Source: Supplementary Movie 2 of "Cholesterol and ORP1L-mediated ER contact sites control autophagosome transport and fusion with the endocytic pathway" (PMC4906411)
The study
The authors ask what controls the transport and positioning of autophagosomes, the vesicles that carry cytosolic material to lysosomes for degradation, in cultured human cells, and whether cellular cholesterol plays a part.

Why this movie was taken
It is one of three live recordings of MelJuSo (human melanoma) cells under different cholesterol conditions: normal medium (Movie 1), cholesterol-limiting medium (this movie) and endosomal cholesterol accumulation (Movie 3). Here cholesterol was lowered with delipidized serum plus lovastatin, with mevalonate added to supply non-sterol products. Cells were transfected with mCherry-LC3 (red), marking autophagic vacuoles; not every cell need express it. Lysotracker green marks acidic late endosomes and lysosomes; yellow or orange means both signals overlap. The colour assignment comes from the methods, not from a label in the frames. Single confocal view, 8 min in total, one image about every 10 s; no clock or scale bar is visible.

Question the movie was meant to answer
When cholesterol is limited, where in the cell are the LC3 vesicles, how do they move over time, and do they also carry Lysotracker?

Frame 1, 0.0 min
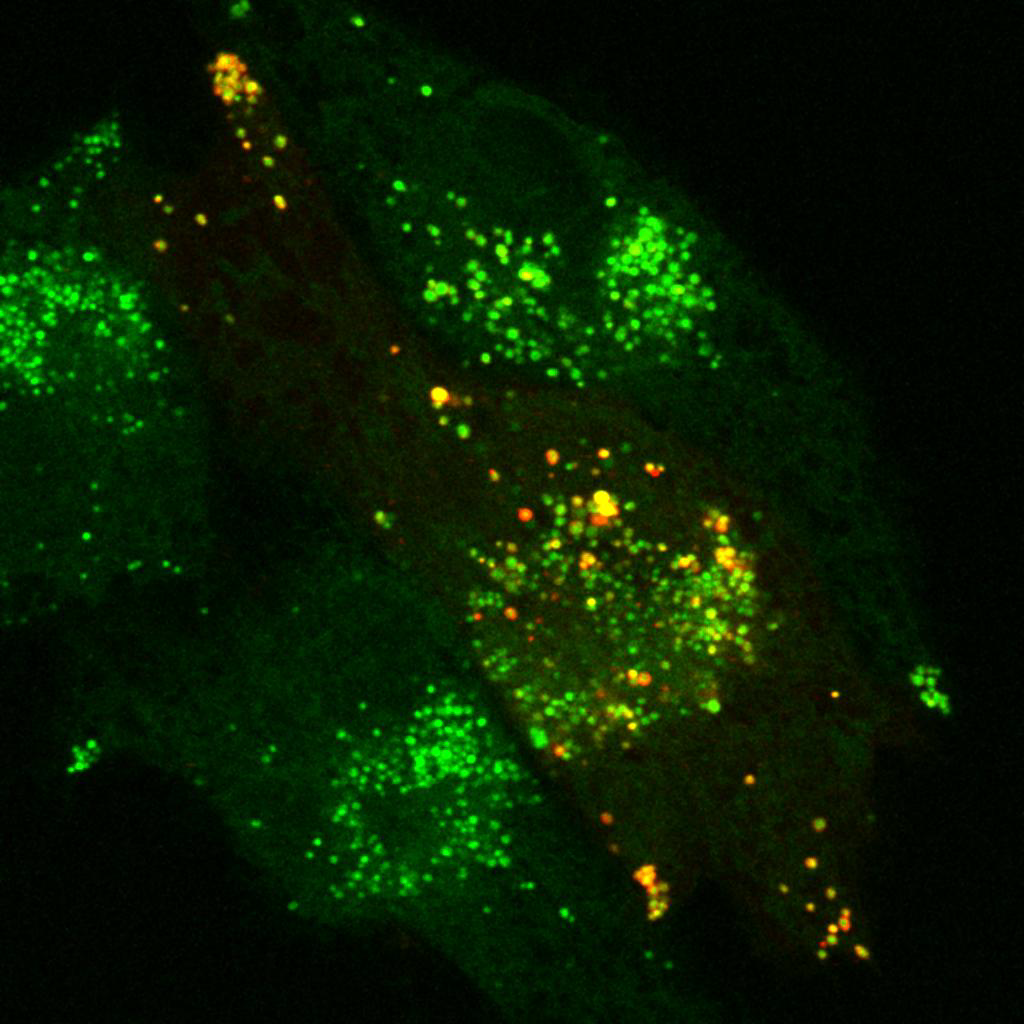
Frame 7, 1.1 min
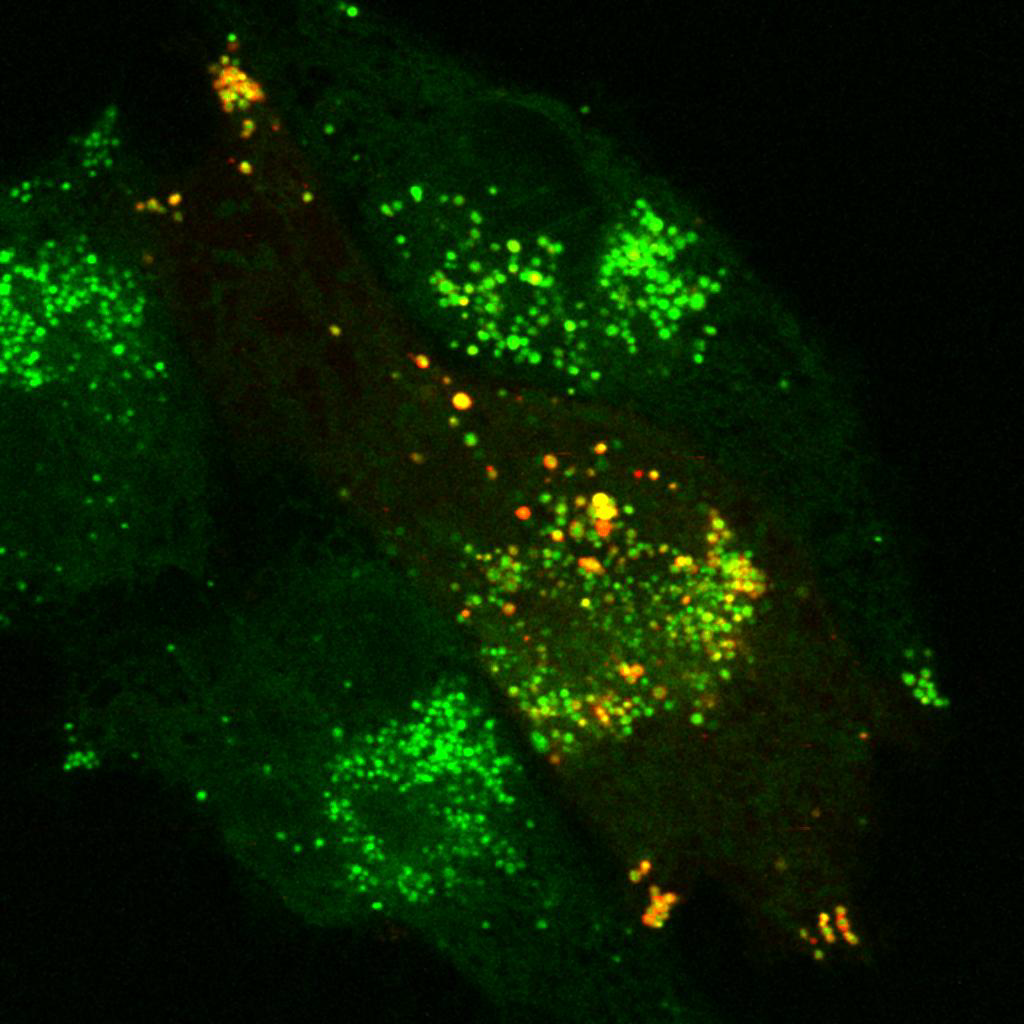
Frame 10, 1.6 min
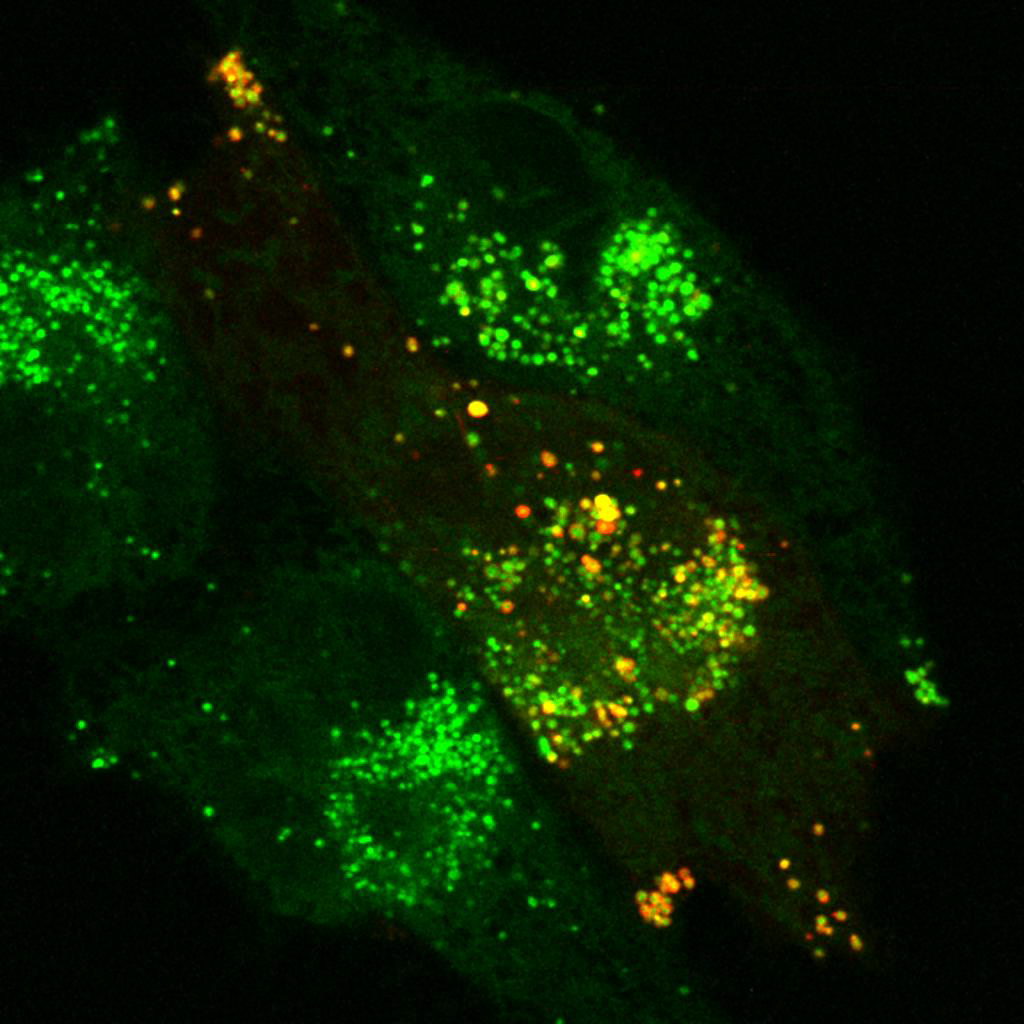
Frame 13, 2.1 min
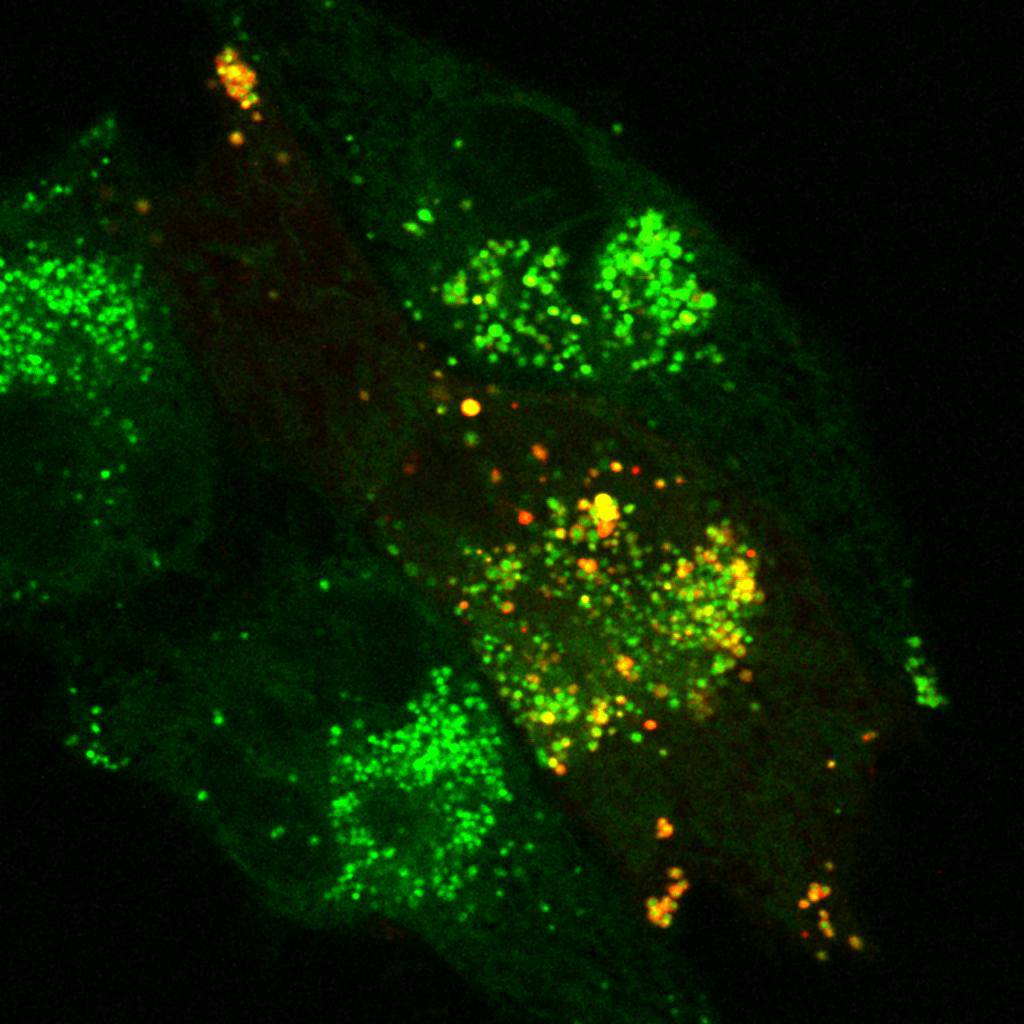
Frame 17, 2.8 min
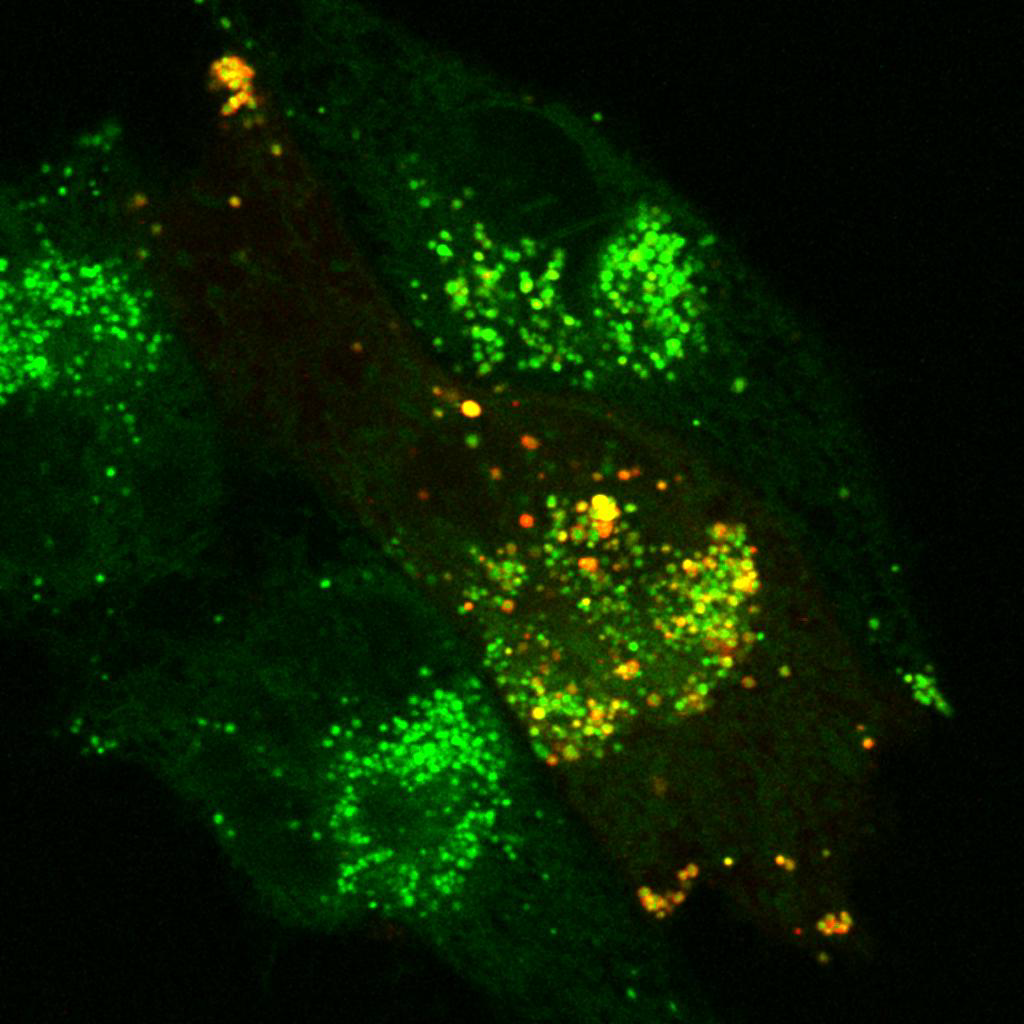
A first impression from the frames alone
A thin LC3 thread may travel along one straight path from an arm vacuole to a central LC3-dominant vacuole. Seen: a thin mCherry-LC3 thread with little or no Lysotracker projects from an arm vacuole at 1.2 min. A detached-looking thread lies nearer the centre at 1.6 min, and a thread ends on the round LC3-dominant vacuole at 2.0 min before fading by 2.1 min. The three segments lie roughly on one straight line and advance inward in order. The notes treated the last as a second tubule. Inference: one LC3-bearing tubular carrier may have pinched off, run inward along one track and reached another vacuole. Established knowledge: tubules that reform lysosomes from autolysosomes are usually described as carrying lysosomal membrane proteins and lacking LC3, so an LC3-rich, Lysotracker-poor tubule would be unusual. It could instead be a recycling intermediate or a stretched, unfused autophagosome membrane.

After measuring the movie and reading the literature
LC3 thread detaches and travels to another vacuole
Once, in one cholesterol-limited melanoma cell, a thin thread marked by an autophagy protein was seen attached to one digestive vesicle, then free in the cell, then touching a second vesicle nearer the centre, with little of the acid dye found in the first.

The claim rests on one event in one cell. What is seen is a thin LC3 thread attached to one vacuole, then free, then touching another. That the same membrane moved, how it moved, and whether it delivered anything are inferred or untested.

In frames 8 and 9 the thread is attached to an arm vacuole carrying LC3 and Lysotracker. In frame 10 it lies free. In frame 11 a fainter segment lies between the two vacuoles; in frame 12 a bright thread sits on the round central vacuole, fading in frame 13. Along a curved path the trailing end advances 80, 133 and about 178 pixels, about 0.3 um/s if the Fig. 1c scale applies. An automatic ridge search found the thread in frames 9, 10 and 12.

The needed test against two separate tubules was to follow the target vacuole throughout. An outward thread appears in 2 of 46 frames, 12 and 13, where one arriving carrier would put it. That supports one carrier, which I put at 0.75. Against it, frame 11 is weak: its line exceeds 2000 random lines, but close to the vacuole it is no brighter than several unrelated frames. A motion streak is unlikely because the thread stays on the donor for two frames and the displaced donor is not smeared along its step; the acquisition mode could not be checked.

The thread holds little Lysotracker, about 6 grey levels in frame 12 where the donor's ratio predicts over 40. Fusion is not shown: the target's LC3 rises about 8% and falls back, is saturated, and has a brief inward point in frame 14. Donor dimming in both channels shows that focus also changes.

No bright free thread was identified in the other two live movies, 0 of 2; three control hits were not viewed. The detector recovers bright synthetic threads in 38/40 and 40/40 trials but misses faint ones. Nothing here links the event to cholesterol.

The source paper does not report it: text, Fig. 1 and Supplementary Fig. 1 show vesicle positions and tracks only.

The nearest paper opened, Munson et al., already shows mCherry-LC3 in LAMP1 tubules, describes a tubule budding off in about 30 s, notes that reformation tubules can lack Lysotracker, and warns that mCherry persists in autolysosomes. So the first reader's reason for surprise fails. What remains is a free LC3 thread followed inward from one vacuole to another. I score it a new case of a known kind.

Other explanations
1. Two separate tubules, one from each vacuole (~0.15). For: 10.7-s gaps, f12 brighter than f11, f11 contact unproven, donor shows another tail in f6-7. Against: free segment in f10; f11 segment between the vacuoles; outward thread on the target in only 2 of 46 frames.
2. Motion streak of a small fast LC3 vesicle under frame averaging (~0.06). For: segment lengths are close to the step per frame and segments nearly abut; averaging is not stated in the passages read. Against: thread beside the donor in both f8 and f9; the donor, displaced 35 px from f9 to f10, has a core of 15.1 x 9.9 px in f10, against 15.0 x 11.9 in f9; 185 compact spots at least 18 px from any spot in the adjacent frames have aspect 1.20 against 1.21 for slower ones. That last test selects compact spots, so it is weak. No direct test of the acquisition mode could be run.
3. One long stationary bridge going in and out of focus (~0.04). For: faint extensions in f9 and f11. Against: the donor side empties first, in order.
4. Bleed-through or codec noise (<0.01): little green in the thread, signal present over several frames.

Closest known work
Nearest, opened: PMC4585463 (Munson 2015). mCherry-LC3 signal in over 90% of LAMP1-GFP tubules after VPS34-IN1; a control LAMP1 tubule buds off and becomes independent in ~30 s; under the inhibitor a tubule extends toward another LAMP1 compartment and springs back. It says mCherry from mCherry-LC3 accumulates in autolysosomes, and that reformation tubules lack Lysotracker (citing Sridhar 2013), although VPS34-dependent ones stained. Same: mCherry-LC3 tubules and budding-off. Left as new: an LC3-marked free thread followed inward from one vacuole to contact with another, in a cholesterol-limited cell (n=1), in the passages read.
PMC12459091 (opened): LRRK2-driven tubules of damaged lysosomes, negative for lysosomal membrane markers, resolve into vesicles that travel and contact healthy lysosomes; opposing motors. Differs: lysosome damage, JIP4 marker, no LC3 thread in the passages read.
PMC6697732 (opened): tubules and scission of LAMP1 proto-lysosomes; LC3 not followed as a moving thread in the passages read.
Abstracts only, not opened: PMC5632962 (LC3 tubules in S. aureus infection), PMC10203878 (StARD9, cholesterol-containing lysosomal tubules).

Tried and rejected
First thread control over other frames: contaminated by passing vesicles, replaced by random lines and fixed-position series (also contaminated later by moving vacuoles). Mass balance donor to thread: rejected, focus changes and the thread already lay outside the donor mask. Target gain of ~8% as proof of fusion: rejected, transient and saturated. Contact in f11: not supported by the ray test. Absence in other movies as evidence for a cholesterol effect: rejected, n=1 and faint threads are undetectable. LC3+ Lysotracker-poor tubule as unusual: rejected by PMC4585463. No formal p value for two coincident tubules.

